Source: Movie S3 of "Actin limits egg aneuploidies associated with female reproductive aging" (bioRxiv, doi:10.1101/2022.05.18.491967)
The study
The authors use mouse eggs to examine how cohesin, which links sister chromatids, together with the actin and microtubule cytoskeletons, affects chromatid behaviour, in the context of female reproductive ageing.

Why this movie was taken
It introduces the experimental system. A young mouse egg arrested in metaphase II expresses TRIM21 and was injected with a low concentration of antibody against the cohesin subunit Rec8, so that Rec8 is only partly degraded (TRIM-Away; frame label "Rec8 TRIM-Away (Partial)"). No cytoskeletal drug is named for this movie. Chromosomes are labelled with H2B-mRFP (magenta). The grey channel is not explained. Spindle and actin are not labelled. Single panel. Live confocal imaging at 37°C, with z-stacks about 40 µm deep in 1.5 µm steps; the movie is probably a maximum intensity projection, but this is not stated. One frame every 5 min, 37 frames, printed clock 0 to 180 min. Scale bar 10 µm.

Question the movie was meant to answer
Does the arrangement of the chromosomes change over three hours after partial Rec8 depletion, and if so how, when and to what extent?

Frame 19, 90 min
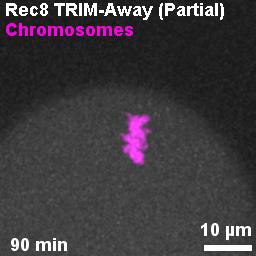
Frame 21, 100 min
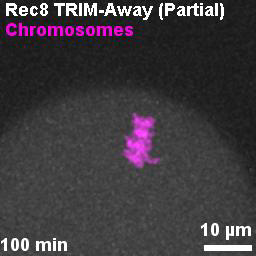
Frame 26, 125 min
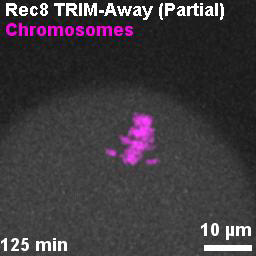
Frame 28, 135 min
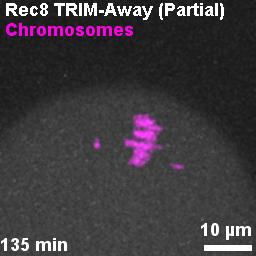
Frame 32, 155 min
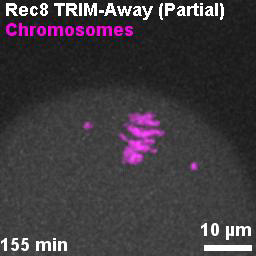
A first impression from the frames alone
The two escaped chromatids wait at the same distance, then leave for opposite poles in the same 5 min interval. Seen: one rod is free by 110 min and the other by 115 min. Their centres stay about 9 µm apart through 125 min, even closing slightly to about 8.7 µm. Both then depart between 125 and 130 min, reaching about 13 and then 17 µm apart, with each moving a similar distance from the plate. Established: once cohesin is gone, each sister depends on its own kinetochore fibre, so departure times need not match. Inference: a matched pause and matched departure of two unlinked bodies suggest either a hidden shared link (a thin DNA or residual cohesin thread through the plate) that finally breaks, or a spindle-wide change in force or opposing friction (actin, chromokinesins, microtubule flux) near 125 min. The mutual approach before release slightly favours a tether.

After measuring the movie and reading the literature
Two escaped chromatids pause, then leave together
In one mouse egg with weakened cohesion, two chromatids pulled from opposite faces of the chromosome plate stall about 9 µm apart for 10 min and then start for opposite poles in the same 5 min interval; the full pattern is seen in 1 of 5 eggs, and frames 5 min apart cannot tell a hidden link from a shared spindle change or coincidence.

The decisive tests of a hidden link, faster imaging and a DNA-bridge marker, cannot be run on these files, and the repeat test came out against a general claim: pause then joint departure is seen in 1 of 5 eggs.

Partial loss of Rec8 should leave sister chromatids weakly held against kinetochore fibres pulling to opposite poles. Here two chromatid-sized rods come off opposite faces of the deeper end of the plate. What is seen: their centres are 9.4, 9.1 and 8.7 µm apart at 115, 120 and 125 min, then 13.1 and 17.8 µm. Tip-to-tip distance shows the same plateau and jump. Both rods contribute similar steps. Drift is absent, the plate is too thin for tilt to explain the change, and the authors' reconstruction of the same egg agrees.

Several measurements weaken the story. The pause is three frames. At a lower threshold the left rod fuses with the plate at 120 and 125 min. The supposed approach is mostly both rods moving right and then left together. Step sizes correlate across the pair (r 0.57), but without the two departure steps r is 0.08.

In other eggs, S6 has an opposite-face pair going out and back together twice, the second time from about 20 µm apart, and S14 one brief paired excursion. Neither shows the plateau. In S5 and S7 opposite chromatids leave at different times, and in S3 a third leaves alone near 160 min. Paired motion occurs for some pairs and is not a rule.

My best reading, inferred, is ordinary: a weakly linked pair stretched near balance disjoins when the link fails, and each half then moves at the usual 0.4-0.5 µm/min. Coincidence is a strong rival: independent departures would share an interval 11-33% of the time, and the case was chosen after viewing. A spindle-wide change is also live: the rest of the plate thickens from about 135 min, and the S6 pair returned together from a distance hard to bridge.

The paper prints this egg at 125 and 150 min (Fig. 2b), missing the step, and the S6 pair as separation and realignment (Fig. S4a). Fig. 4a stills are too sparse. In the passages read it does not compare sisters. Tether-coordinated partners are known in crane-fly anaphase and piecemeal cohesion loss in arrested human cells. What is left as new is pair timing in one egg; the authors' 3D tracks could test it across pairs.

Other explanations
1. Coincidence at coarse sampling, about 30%. For: two independent chromatids share a 5 min interval 11-33% of the time for leaving chances of 0.2-0.5 per frame, and the case was picked after viewing. S5: left out at 40 min, another left at 50, right free only at 70. S7 (cytochalasin D): right out at 10 min, left seen from 15-20 and gone by 25 while right stays out. S14: a left chromatid alone at 45-50 min. S3: a third leaves alone at about 160. Against: joint out-and-back motion in S6.
2. Spindle-wide change in force or friction, about 22%. For: the upper half of the plate, far from the rods, thickens from 4.1-5.0 µm at 100-130 min to 5.1-6.5 at 135-160; the S6 pair reverses together. Against: thickening is gradual and follows the step, the plate was already 5.25 µm at 0 min, and no other chromatid left at 130.
3. Artefact of projection, segmentation or contact, about 8%. For: left rod merges at a low threshold. Against: tip measure, plate width, zero drift, S4 reconstruction.

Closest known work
Nearest: PMC9858517 (opened by passages), the published version: same system; separation, speed and realignment of chromatids to opposite sides of the equator. Left as new: only the within-pair timing in one egg. 
PMC7405647 (opened by passages): elastic tethers coordinate partner chromosomes in crane-fly anaphase, uncoupled when arms are cut; same idea, different cell, homologues in anaphase I. 
PMC3149067 (opened by passages): arrested human cells lose cohesion on some chromosomes, with stretched sisters and microtubule-driven scattering; 'uncoordinated' is between chromosomes, not between the two sisters. 
PMC12618256 (opened by passages): degron REC8 in mouse eggs, dose-dependent separation; no sister timing in those passages. 
PMC2938479 and PMC6168270 (abstracts in search only, not opened): residual cohesion stretching yeast sisters; disjunction only after more than 80% cohesin loss.

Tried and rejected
Tests the claim needs. Run: drift, duplicates, tilt, none explains the step. Run: sustained step correlation between the two rods, came out weak once the departure is removed (r 0.08). Run: repeats in 4 other eggs, plateau 0 of 4; S7 tracked in every frame to 115 min shows offset departures. Run, inconclusive: a thread between rods and plate; right gap near or below background in 2 of 3 pause frames, left gap raised at 120 and 125 but very narrow and affected by compression. Cannot be run: seconds-scale timing, a DNA-bridge marker, cutting the link, sister identity. Chromatid brightness as proof of sisterhood was dropped because the movie is a processed projection. 'Mutual approach favours a tether' was rejected. Title and abstract searches showed no report of paired sister timing after Rec8 loss in eggs.

